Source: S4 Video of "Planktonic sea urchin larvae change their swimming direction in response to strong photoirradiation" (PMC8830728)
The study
The authors expose planktonic sea urchin larvae, which swim with cilia, to strong light, and test which body parts, photoreceptor and nerve cells matter for how they swim.

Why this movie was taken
It belongs to the knockdown experiments on Opsin2, a candidate photoreceptor protein. It shows one pluteus larva (4-5 days old, probably Hemicentrotus pulcherrimus) injected with an Opsin2 morpholino; which of the two morpholinos is not stated. The larva is attached to a poly-lysine-coated glass slide in a drop of seawater, so it is held in place. The small particles are added diatoms (Chaetoceros), whose movement shows the water current made by the cilia. There is no fluorescent marker. Filming starts under ambient room light; then the microscope lamp is switched on as the strong light, so the picture's brightness and colour change. Single panel; no clock, scale bar or labels. Frame interval is not given.

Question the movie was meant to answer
How does the water current in front of an Opsin2-knockdown larva compare before and after the strong light is turned on?

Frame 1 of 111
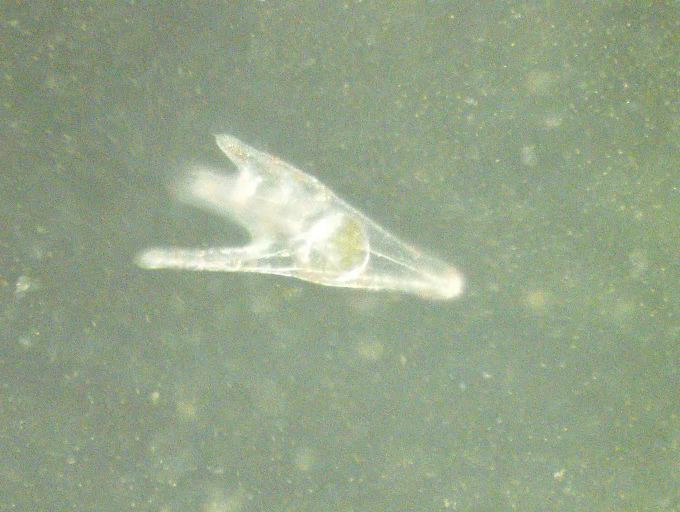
This larva is a four- to five-day pluteus, a swimming feeder whose ciliary band runs along the arms and around the mouth region. Calcite skeletal rods, visible as thin bright lines converging on the pointed posterior end, stiffen the body and hold the arms forward. In pluteus larvae generally, the band cilia normally beat so that water passes from the arms toward the rear; this drives the animal arms-first and brings algae toward the mouth. Because this larva is glued down, the same beating should move water past it instead, and the diatoms around it will trace that current. Echinoid larvae can also reverse their ciliary beat under nervous control, which would push water away from the front.

The experiment asks whether strong light changes the flow ahead of the arms when the morpholino has reduced Opsin2, a candidate light sensor.

The larva is still under room light, as the dim, grainy picture suggests. Its arms are extended, the body is well formed and the rounded stomach holds yellow-green material, probably swallowed algae, so the knockdown has not grossly blocked development or, probably, feeding. The cilia are not resolved, and one frame cannot show whether, or which way, they are driving water.

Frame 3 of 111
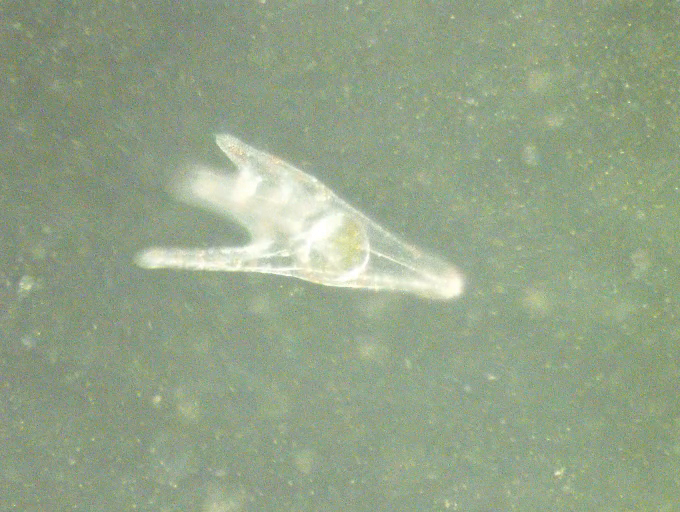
The larva's cilia are probably driving water from front to rear, the normal direction for swimming and feeding. Over this short interval, several faint particles ahead of the arms shift toward the larva, while the larger clump there creeps the same way by much less. A few out-of-focus particles beside and behind the body also edge rearward, as expected if the band cilia are pulling water in past the arms and sending it back along the body.

The body and arms hold their position, so glue is resisting whatever thrust the cilia produce, and the displacement belongs to the water rather than to a moving larva. The shifts are small and come from only two moments, so slow drift of the seawater drop could contribute. The brightness is unchanged, so this is still the room-light baseline; it says nothing yet about whether the Opsin2 knockdown alters the response to strong light.

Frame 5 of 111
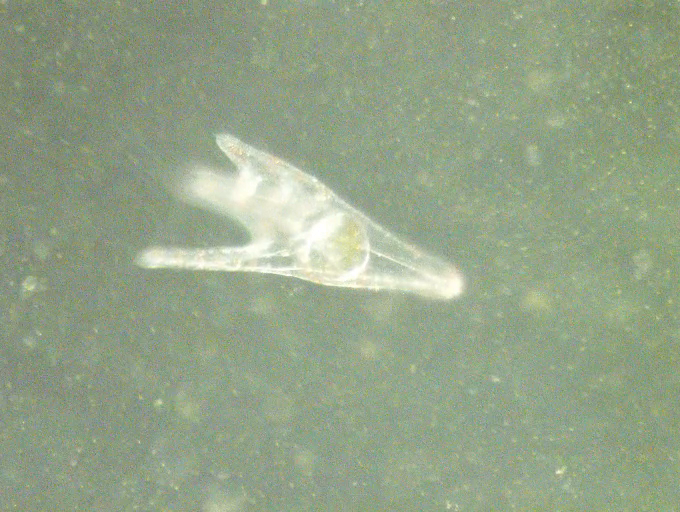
The larva's band cilia are probably still beating in the forward-swimming direction under room light, drawing water in past the arms and sending it rearward. Several diatoms and the larger clump ahead of the arms have again shifted toward the larva. Blurred particles beside the body move toward its posterior end, while many particles farther away barely move.

That unevenness weakens the simple-drift explanation, because a sliding drop would carry everything along more equally, though differences in depth could add to it. Faint streaks slanting toward the mouth region probably mark diatoms fast enough to blur within one exposure, so the strongest part of the current may lie there; a streak alone does not show which way its particle is going.

The arms and body stay put, with no sign of muscle-driven arm movement. Brightness is unchanged, so this is a second baseline interval, and the effect of reducing Opsin2 remains untested.

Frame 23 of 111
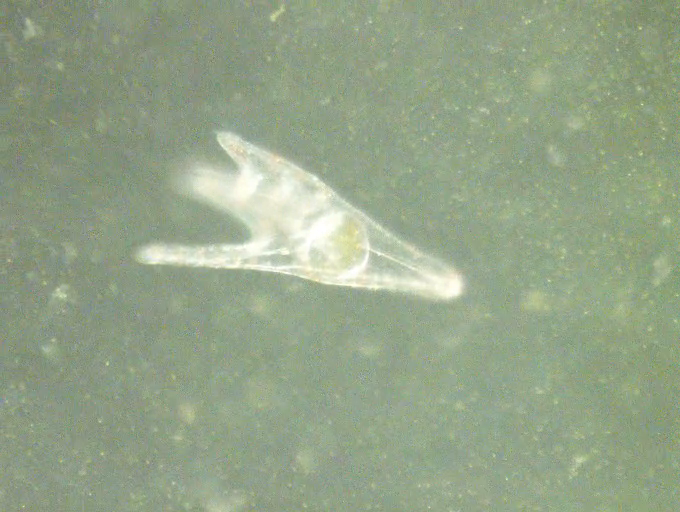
The larva is still driving water from front to rear under room light, with no sign of reversed beating over this longer interval. The large clump ahead of the lower arm has moved clearly closer to that arm, and a second large clump has entered from far in front and is heading obliquely toward the mouth region. The small diatoms in front no longer match their earlier arrangement.

Free particles elsewhere do not move as one body of water. Those straight behind the posterior end travel rearward, some farther than the front clump and some less than half as far, and a particle outside the lower arm moves mainly outward. A few large spots beside and behind the body stay where they were and are probably stuck to the glass, so their stillness says nothing about the water. These different directions and distances fit pumping by the band cilia better than sliding of the whole drop, although differences in depth also affect speed.

The body stays in place; the tip of the lower arm has crept very slightly toward the upper arms. Illumination remains at room-light level, so the interval extends the baseline without testing how the Opsin2 knockdown responds to strong light.

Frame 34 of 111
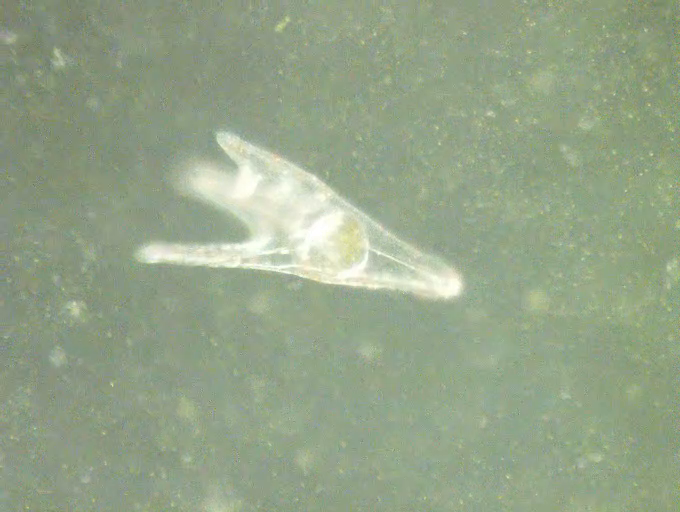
The larva is still probably pumping water from front to rear under room light, and the case for ciliary pumping is now stronger. Ahead of the arms, a clump far out in front travels obliquely toward the larva, covering roughly twice the distance of the clump near the lower arm. Particles beyond the posterior end move more slowly and almost straight rearward. Sliding of the whole drop should not give such different directions, although depth may account for some of the speed differences.

The clump near the lower arm now slips outward and rearward rather than closing on the tip, so this water is probably passing outside the arm instead of being drawn between the arms to the mouth. Faint streaks in front keep their slant toward the oral region.

No particle I can follow turns away toward the front, so there is no evidence of ciliary reversal. The arms hold their posture and illumination is unchanged; the response of this Opsin2-knockdown larva to strong light remains untested.

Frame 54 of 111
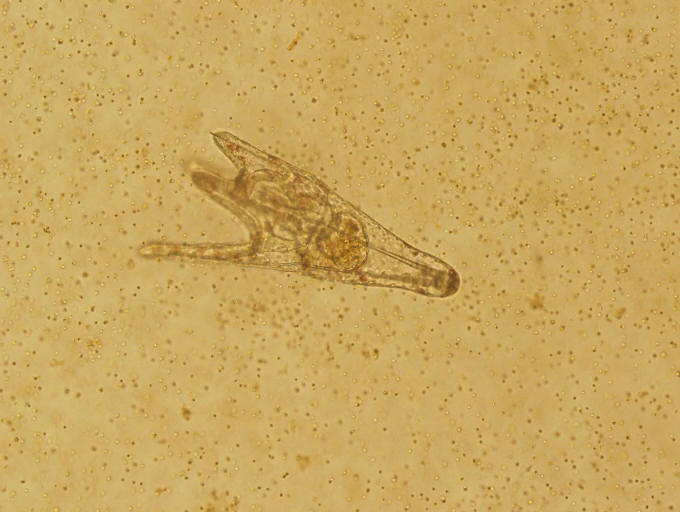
The larva is now under the strong light, the stimulus that should activate its photoreceptors, and its cilia are again seen drawing water toward the mouth as soon as particles can be followed. The lamp comes on around frame 36, and the image is then so overexposed that no particle is visible from about frame 39 to 49. From frame 50 the larva and diatoms can be made out, faintly at first, and at every step up to frame 54 the diatoms ahead of the arms move obliquely toward the larva. Their pace per frame is about the same as under room light.

During the blind stretch the direction cannot be seen. A clump outside the lower arm, probably the one followed under room light, reappears farther outward and rearward, roughly where its earlier path would have taken it. A long reversal is therefore unlikely, but a brief one cannot be excluded.

The arms and body keep nearly the same posture, so light has not caused lasting muscular bending. Transmitted light now reveals the folded mouth and foregut, granular material in the stomach and reddish spots, probably pigment cells. It also exposes many more diatoms, so their apparent increase is optical. Several clumps that do not move at all are probably stuck to the glass.

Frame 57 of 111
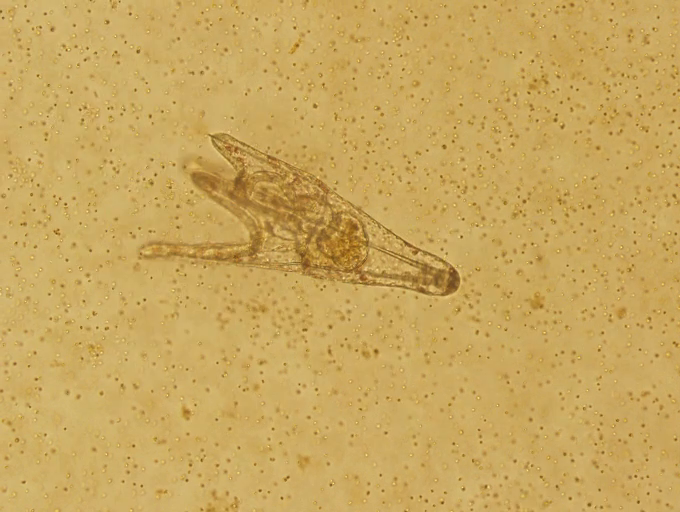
The larva keeps pumping water from front to rear under the strong light. Ahead of the arms, a loose diatom group advances obliquely toward the oral region at every step. A second group farther out follows a similar slanting path, and a small dark cluster farther forward moves steadily toward the larva. The group nearest the arms travels about three times as far as that dark cluster, while diatoms behind the posterior end drift slowly rearward. Inflow that converges on the arms and quickens near them is explained better by the band cilia than by drift of the whole drop. The clumps beside the body that do not move are probably stuck to the glass and cannot settle that question.

Ciliary reversal should push these groups away from the mouth, and none turns back. The cilia probably keep their forward-type beat, and the arms hold still. This fits a role for Opsin2 in triggering a light-induced reversal, but this movie has no control larva, and a delayed response remains possible.

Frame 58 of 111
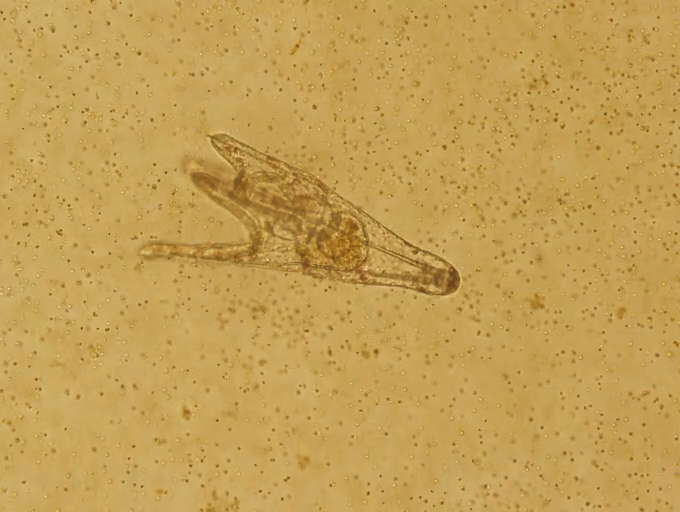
The larva keeps drawing water in toward its mouth under the strong light, with no sign of ciliary reversal in this step. The loose diatom group ahead of the arms moves farther along its oblique path into the space between them, while the small dark cluster farther forward advances much less and the diatoms behind the body hardly at all. Flow that strengthens toward the arms again favours a local current made by the ciliary band. The group also looks fainter and less compact, but the whole picture darkens and loses fine detail at this step, so this is no evidence that the current is pulling it apart.

The arms and body hold still, so the current is probably maintained by cilia without muscle-driven arm movement. One short step adds only modestly to the evidence that inflow persists in this Opsin2-knockdown larva; it does not show whether the current has weakened since the room-light period, and a later response remains possible.

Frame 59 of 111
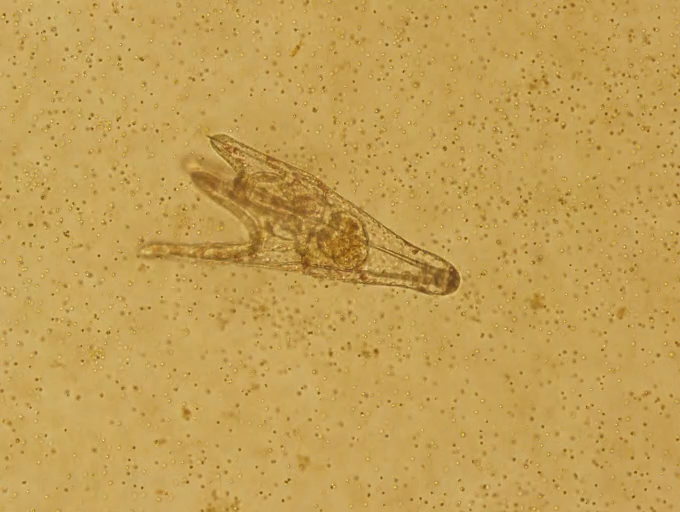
The larva is still drawing water into the space between its arms under the strong light. The loose diatom group that was heading there now lies between the arms as a brownish patch with single diatoms around it. Farther forward, the small dark cluster and the diatoms around it advance toward the larva by about twice their previous step. Diatoms behind the body also cover more than twice their usual distance, so more time probably passed between these two pictures; the cilia need not have sped up. Nothing is pushed outward, as ciliary reversal would predict.

The greater number of diatoms between the arms is not good evidence of faster delivery, because fine detail is sharper across the field and the group has simply arrived there.

The arms keep their posture, and this Opsin2-knockdown larva shows no clear new light response.

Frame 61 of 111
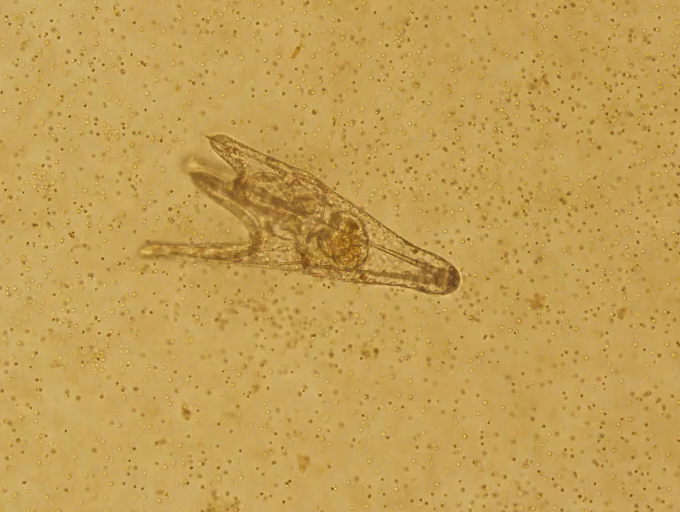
The larva is still drawing water toward its mouth under the strong light. The loose diatom group farther out in front continues its slanting approach, and the small dark cluster advances at both steps. Inflow converges on the arms while diatoms behind the body creep rearward, as expected if the ciliary band is the pump. Between the arms, the brownish patch has slipped a little toward the lower arm, and single diatoms there rearrange too much to match one by one, so they cannot show whether flow there is faster or slower.

The stomach keeps its rounded outline with a slight notch on the mouth-facing side, where foregut and stomach meet. The notch was already faintly visible before this interval and does not deepen clearly here, so I see no distinct visceral contraction. In other work on this species, strong light opens the pyloric sphincter in some larvae over minutes (PMC8022552); nothing here can be tied to such a response. I see no sign of ciliary reversal.

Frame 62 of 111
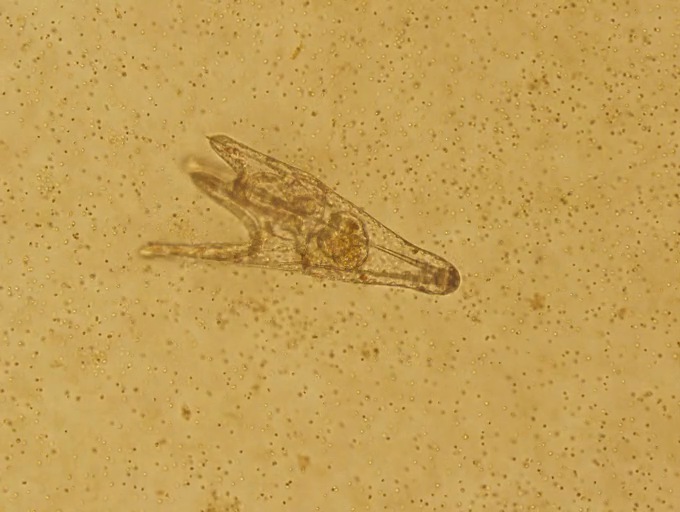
The larva is still drawing water toward its mouth under the strong light, and its cilia probably keep their forward-type beat. The two loose diatom groups in front and the compact dark cluster all advance again. Diatoms strung out just ahead of the upper arms move with the nearer group, slanting toward the opening between the arms. The inflow is faster near the arms than far in front, so this remains local pumping rather than drift, and nothing is pushed outward as ciliary reversal would require.

The brownish patch between the arms barely moves while water outside comes in. Flow there may be slow or circling, or the patch may lie at a different depth, so its presence says little about how fast food is being delivered.

The stomach and arms do not change visibly in this short step.

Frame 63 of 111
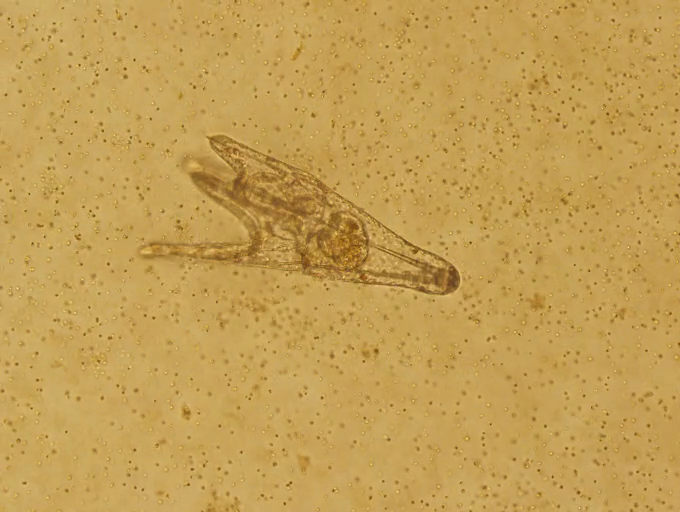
The larva's ciliary band keeps pulling water toward the opening between the arms, and the current changes neither direction nor, visibly, strength in this step. The loose diatom group nearest the upper arms slants inward again, and a small clump off those arm tips shifts the same way. The farther group and the dark cluster advance less and almost straight toward the larva. Flow that converges on the arms and is faster close to them points to cilia as the pump. Clumps beside and behind the body stay put, and nothing reverses.

Between the arms, the brownish patch stays in place but looks shorter on its mouthward side. Some diatoms may have been carried on toward the mouth, or may have left the focal plane; no captured cell can be followed.

The stomach and arms are unchanged. This Opsin2-knockdown larva therefore still shows forward-type pumping under the strong light, with no delayed reversal so far.

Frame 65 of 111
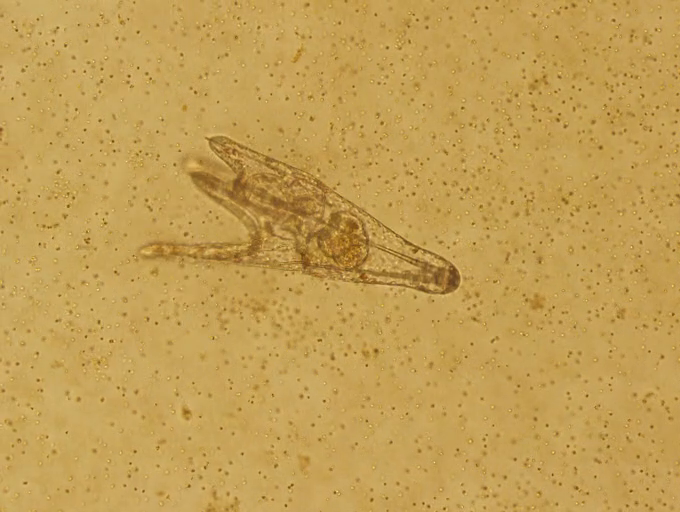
The larva is still drawing water toward its mouth at an unchanged rate under the strong light. The two loose diatom groups, the dark cluster and the small clump off the upper arm tips all advance in both steps, covering about twice as much in the first as in the second. Diatoms behind the body show a larger first step too, so a longer gap between pictures explains the difference better than band cilia speeding up and then slackening.

The brownish patch between the arms moves close to the lower arm, then thins to a few dark diatoms. They may have been carried across that arm's ciliary band, taken toward the mouth or moved out of focus; no cell can be followed through. A similar blurred clump just outside the lower arm near its tip is a different one: it has been there for several frames and is sliding slowly rearward along the arm. There is thus no sign of a local outward-and-forward current.

The arms hold their posture, with no clear stomach contraction. This Opsin2-knockdown larva still shows no reversal.

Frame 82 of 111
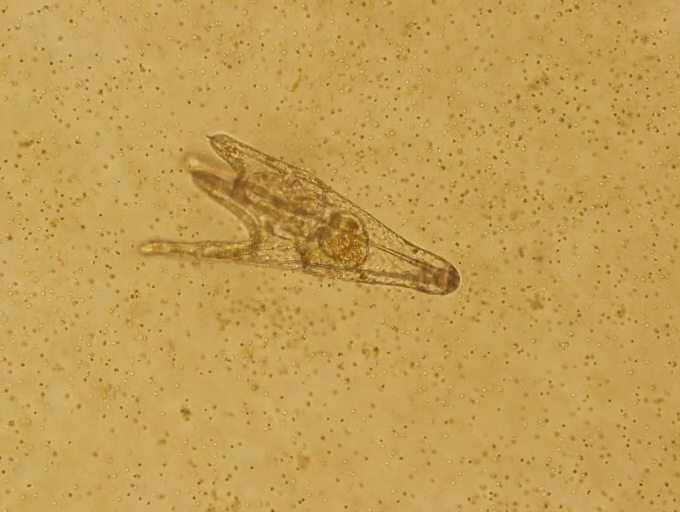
The larva is still drawing water in past its arms well into the strong-light period, with no reversal at any step. The loose diatom groups that were approaching the mouth region are no longer ahead of the arms, and new clumps have taken their place and advance toward the larva. The compact dark cluster has come up to the lower arm, passed outside its tip and gone on outward and rearward. A loose brownish clump beside that arm travels the same way before spreading out, which fits water sent outward and rearward across the band during normal beating. The blurred cloud of diatoms farther along that flank keeps its place and is probably stuck to the glass.

On the opposite flank, a rod-shaped particle moves steadily inward toward the body. Just outside this flank, diatoms that earlier moved inward and slightly rearward now move inward and slightly forward, toward the upper arms. An eddy there has probably grown or shifted, which could reflect a local change in beating along that stretch of band, but also a small tilt of the body or tracers at another depth.

Inflow ahead of the arms keeps the same pace, so forward-type pumping at the front persists with Opsin2 reduced.

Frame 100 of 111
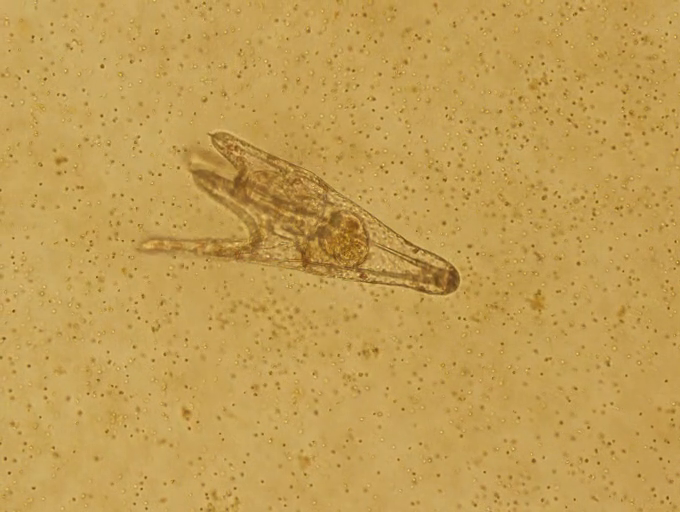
The larva is still drawing water in past its arms late in the strong-light period, and the flow quickens close to the ciliary band. A brown diatom clump far in front has moved obliquely toward the larva, advancing in the same direction all the way. Diatoms nearing the upper arm tips travel faster than this distant clump, while another cluster passes outside the lower arm tip, moving outward and rearward. Behind the body, free diatoms drift slowly rearward. Flow that converges on the arms and leaves along the flank and rear is what band cilia would produce, and drift of the drop would not.

Along the flank on the upper-arm side, water still moves inward and slightly forward, and the rod-shaped particle now reaches that side close to the arms.

None of these tracers in front pauses or turns back, and the arms keep their posture apart from a slight creep of the lower arm tip toward the upper arms. The notch on the stomach's mouth-facing side has slowly become darker; slow visceral change or a small tilt could cause this. With Opsin2 reduced, forward-type beating probably persists under light. This is consistent with Opsin2 being needed for a light-induced reversal, though that conclusion requires a control larva.

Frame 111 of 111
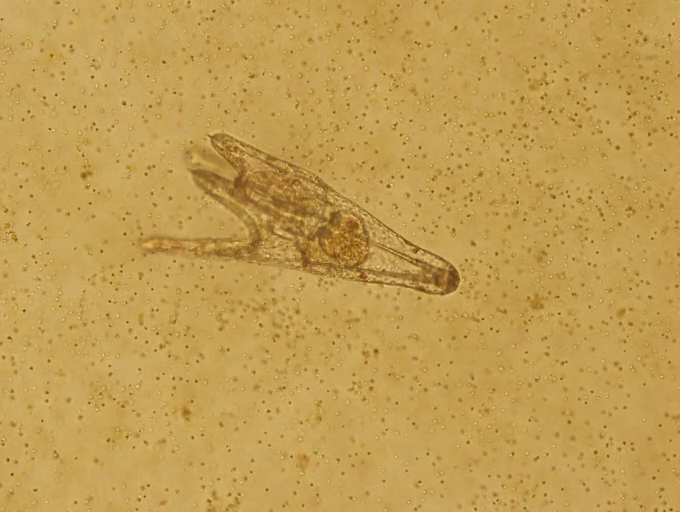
The larva ends the movie still drawing water in from ahead of its arms, so its ciliary band probably keeps the forward-type beat to the last frame under strong light. The brown diatom clump far in front moves farther along its oblique path toward the mouth region, advancing at a fairly even pace without pausing or turning back. A string of diatoms trails from it, and another clump has entered from farther ahead. Free diatoms behind the body continue slowly rearward, while the larger clumps that hold their places there are probably stuck to the glass. The arms and stomach show no clear contraction.

Inflow ahead of the arms is visible both under room light and to the end of the strong-light period, at nearly the same pace per frame and with no sustained reversal. This is what one would expect if Opsin2 is needed for a light-induced reversal. In another movie of the same study, a larva filmed in the same way did reverse its current after the lamp came on, but one larva of each kind cannot establish the effect, and a brief reversal while the image was overexposed could have been missed.

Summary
A pluteus swims and feeds with a ciliary band along its arms. Because this larva is glued down, the beating moves water instead of the body. Under room light (frames 1–35), diatoms ahead of the arms moved obliquely toward the mouth, faster near the arms, and left outward and rearward. The lamp came on at about frame 36; no particle is visible from about frame 39 to 49. From frame 50, faintly at first, diatoms can be followed again, and those ahead of the arms kept approaching at every step to frame 111. Free diatoms behind the body drifted slowly rearward. This converging inflow, quickest near the arms, shows that the band cilia, probably beating in the forward-swimming direction, drove the current; the clumps that never moved are probably stuck to the glass. The cilia were never resolved. Along the flank on the upper-arm side, water turned from inward-rearward to inward-forward during the lit period. The body stayed in place and the lower arm tip crept slightly toward the upper arms. The frame interval is unknown and some steps are about double, so only distance per frame, averaged over several frames, can be compared.

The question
Water in front of this Opsin2-knockdown larva moved toward it before the strong light and still did so afterwards, with no reversal at any visible step (frames 50–111). Its average pace per frame ahead of the arms was also nearly the same, roughly 1% of body length per frame in both periods; this assumes an unchanged filming rate, and different particles were visible in the two lights. The overexposed stretch could hide a brief reversal, although a clump that probably crossed it reappeared about where steady flow would have carried it. In the same study's S3 movie, filmed the same way, inflow continued while the picture was overexposed, then reversed and stayed outward to the end. The contrast fits a need for Opsin2 in light-induced reversal, but it is one larva against one, and S3's caption does not call it a matched control.

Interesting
1. Water just outside the flank on the upper-arm side moved inward and slightly rearward under room light and at frames 50–57, but inward and slightly forward by frames 76–84 and to the end, while inflow in front stayed constant. Part of the band may have changed its beat, or an eddy may have shifted as the body tilted. I am fairly sure of the flow change, not of its cause. High-speed imaging of cilia on that flank, at fixed focus with and without the lamp, would test this.

2. The notch on the stomach's mouth-facing side darkened slowly between frames 54 and 111, without a sudden contraction. In this species strong light opens the pylorus in some larvae over minutes (PMC8022552), but a small tilt or focus change could look the same; confidence is low. Filming at fixed focus with muscle labelled would separate these.

3. The gap between the lower and upper arm tips narrowed by less than a tenth over the movie, mostly because the lower tip crept inward. The lower tip was already moving before the lamp came on, so light probably did not start it. Slow muscle tone, settling on the glue or body roll could explain it. Tracking the skeletal rods in three dimensions, with and without a muscle relaxant, would separate these.

